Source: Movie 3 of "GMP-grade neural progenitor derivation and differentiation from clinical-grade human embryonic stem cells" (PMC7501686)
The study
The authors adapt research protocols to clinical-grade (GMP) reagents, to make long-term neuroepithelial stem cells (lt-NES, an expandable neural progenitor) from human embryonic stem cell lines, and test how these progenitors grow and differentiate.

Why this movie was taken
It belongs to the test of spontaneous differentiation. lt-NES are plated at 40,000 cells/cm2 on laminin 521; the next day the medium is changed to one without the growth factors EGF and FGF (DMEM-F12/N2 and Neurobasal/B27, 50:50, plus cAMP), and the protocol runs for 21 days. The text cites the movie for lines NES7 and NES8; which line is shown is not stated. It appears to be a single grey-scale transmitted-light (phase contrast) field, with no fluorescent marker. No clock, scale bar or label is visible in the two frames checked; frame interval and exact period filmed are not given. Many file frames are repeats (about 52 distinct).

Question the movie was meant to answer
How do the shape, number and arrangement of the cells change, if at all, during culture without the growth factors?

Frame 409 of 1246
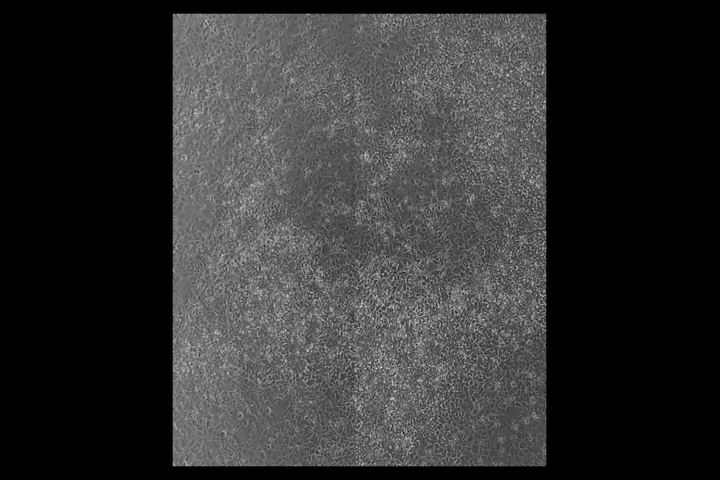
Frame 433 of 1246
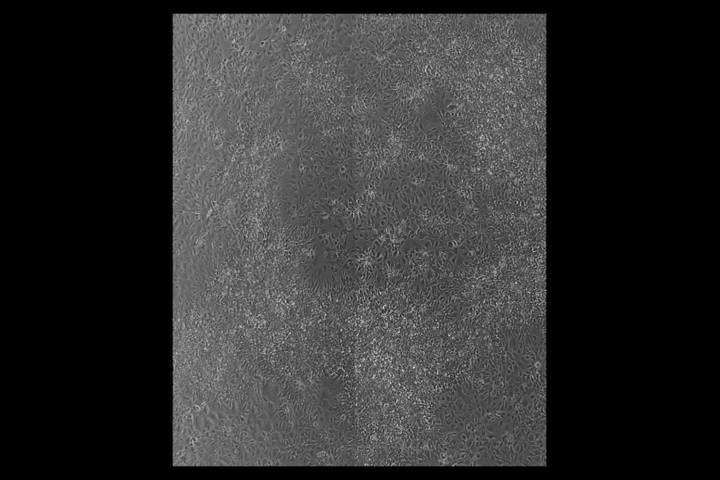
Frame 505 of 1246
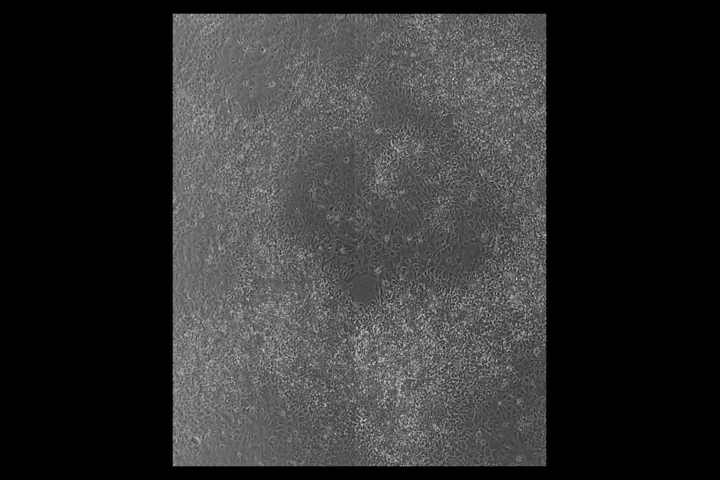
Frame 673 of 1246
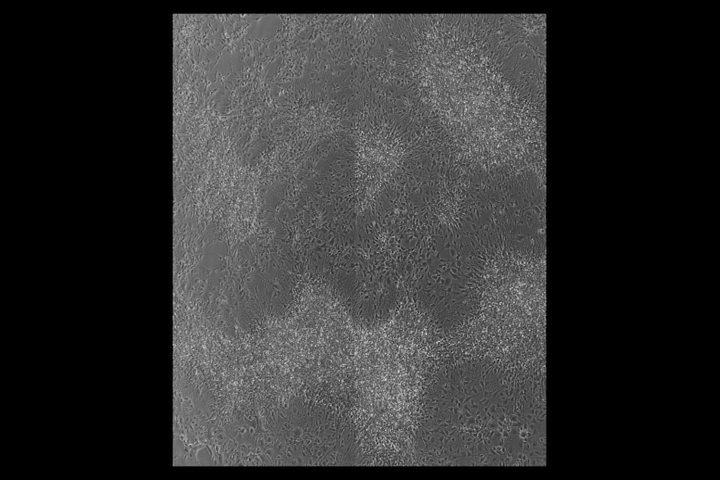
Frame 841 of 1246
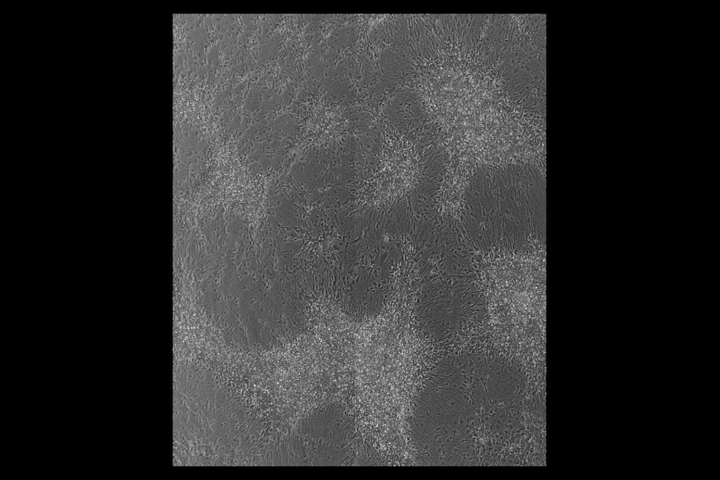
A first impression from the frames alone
A nearly continuous progenitor sheet separates into compact masses and thin territory, resembling dewetting. Seen: a crowded sheet (frames 313 to 409) becomes sharp-edged dense masses divided by loose zones by frame 673, with rounder and fewer masses by about frame 913. Established: adhesive, contractile cell sheets can retract into aggregates when cohesion and tension exceed substrate grip. Inference: growth-factor withdrawal or neuronal differentiation may shift that balance. Cell loss from the loose zones, or simple overgrowth, is an alternative.

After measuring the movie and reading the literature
Crowded nerve-progenitor sheet gathers into clumps joined by fibres
In one filmed field, a crowded layer of human nerve progenitors without growth factors sorts into dense clumps separated by thin but still occupied zones with radiating fibres, which fits the neuron clusters already described for these cells better than a sheet peeling open like a dewetting film.

The deciding tests are missing: cells cannot be followed between images, and there is no matched growth-factor control, inhibitor or death marker. This is one field of one movie.

What is seen is real. After EGF and FGF are removed the progenitors fill the field, and by frames 313-409 the layer is dense and nearly continuous. It then sorts into dense territories and thinner zones, most clearly between 577 and 673, about days 12-14 at the supplement's 12 h interval, although 52 images overrun the stated 21 days. In areas that end up loose, resolvable cell peaks fall from 174 to 116 per 10^4 pixels between 409 and 673; areas that end up dense stay at the counting ceiling. The masses then persist: the registered map at 673 correlates 0.76 with 769, but 0.08 with 409.

'Rounder and fewer by 913' is mixed. Mass number does not fall below its 409 value. Solidity does rise to 913-985, but it drops again at 1009 and another shape measure goes the other way. At 913 the field also jumps about 32 pixels sideways. A tile seam makes some straight edges.

A dewetting film opens bare holes that grow. Here the zones between masses stay covered by cells and later fibres. Four smooth patches could be followed; all four regained texture after their minimum, three within about a day and one only partly. Smooth muscle sheets, the nearest published dewetting case, behave differently: holes widen and the sheet tears off. Some compaction, a thinning bridge and sharp edges do favour contraction, so it may contribute.

Neuronal clustering fits better. Fibres pointing outward from mass edges become clear at 601-625. Figure 4A shows the same end-state, stained for neuronal markers, in three of three lines, although the text speaks only of a homogenous network. The 2012 lt-NES paper already reports clusters of neurons with radially projecting axons after growth factor withdrawal, and filmed rat neurons gather as neurites bundle.

How it begins stays open. Separation seems to precede strong alignment, but 7 of 8 earlier images already sit slightly above control, and a contrast step falls at 577-601. Death or wash-off is not excluded, though bright round objects fall. The proliferating progenitor movie stays even but lasts three days, so growth factor withdrawal is untested as the cause.

Verdict: a real rearrangement of a known kind, with the dewetting label not established.

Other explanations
(a) Dewetting or contractile retraction of a cohesive sheet as the main process: 0.17. For: sharp edges and a thinning bridge, dense fraction falling 0.59 to 0.47, solidity rising to 913-985, precedent in smooth muscle. Against: no growing bare hole seen; 4 of 4 smooth patches regained texture, though one stayed thin; zones stay occupied; mass count does not fall and solidity drops again at 1009. Twelve-hour sampling could miss brief holes. Contractility as one contributor is not excluded.

(b) Local death or wash-off in the loose zones: 0.12. For: loose-zone density falls while dense-zone counts do not visibly rise (saturated); contrast steps at 433 and 601 could be washes. Against: bright round objects fall through the separation, 55 (409), 42 (577), 16 (673) in the analysed field; weak, because washing and sampling hide debris.

(c) Overgrowth with stacking alone: 0.04; explains the dense sheet, not the later thinning.

(d) Imaging artefact as the whole effect: 0.02. Seam, contrast steps and field jumps distort edges and the look at 913, but masses are visible at cell scale and persist after registration.

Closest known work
Nearest: PMC3260177 (opened, passages): lt-NES after growth factor withdrawal form clusters of neurons with radially projecting axons. Same cell type and end-state. Left as new here: only the filmed course of one field, a near-continuous sheet sorting into masses, with smooth patches that refill.
PMC3222678 (opened): evenly spread rat hippocampal neurons gather into clusters that merge while neurites bundle; tension proposed. Same kind of process; different cells, patterned substrate, tracked cells.
PMC10008632 (opened): smooth muscle sheets open holes, retract and round up, modelled as fracture and active dewetting, slowed by blebbistatin. Same idea as the first reader's; their holes grow and the sheet tears off.
PMC6176946 (opened): human iPSC sensory neurons form clusters with radial projections, reduced by CXCR4 inhibition; different lineage.
PMC8129100 (opened): neuron-driven aggregation and contraction in confined 3D cultures.
PMC6868015 (opened): cortical networks on laminin 521; the passages searched do not describe soma clustering.

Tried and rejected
Bare-patch detector: first version found nothing in frame 505 where a patch is visible; a version recalibrated on that patch found only its core and missed the others seen by eye. Replaced by following four patches chosen by eye; a fifth position at frame 481 turned out to be the same patch as 433 or not a patch minimum, and was dropped. Debris detector: first version returned almost zero; replaced by lower thresholds. Cell tracking or flow: not possible, fine correlation 0.00-0.05. Otsu texture masks merge bridges and follow left-side shading. Total cell conservation: not testable because dense-area counts saturate. Alignment against one fixed 673 mask gives a gradual rise (0.11 at 577, 0.12 at 601, 0.15 at 625), weaker evidence for a sharp onset. One script failed midway and was rerun.

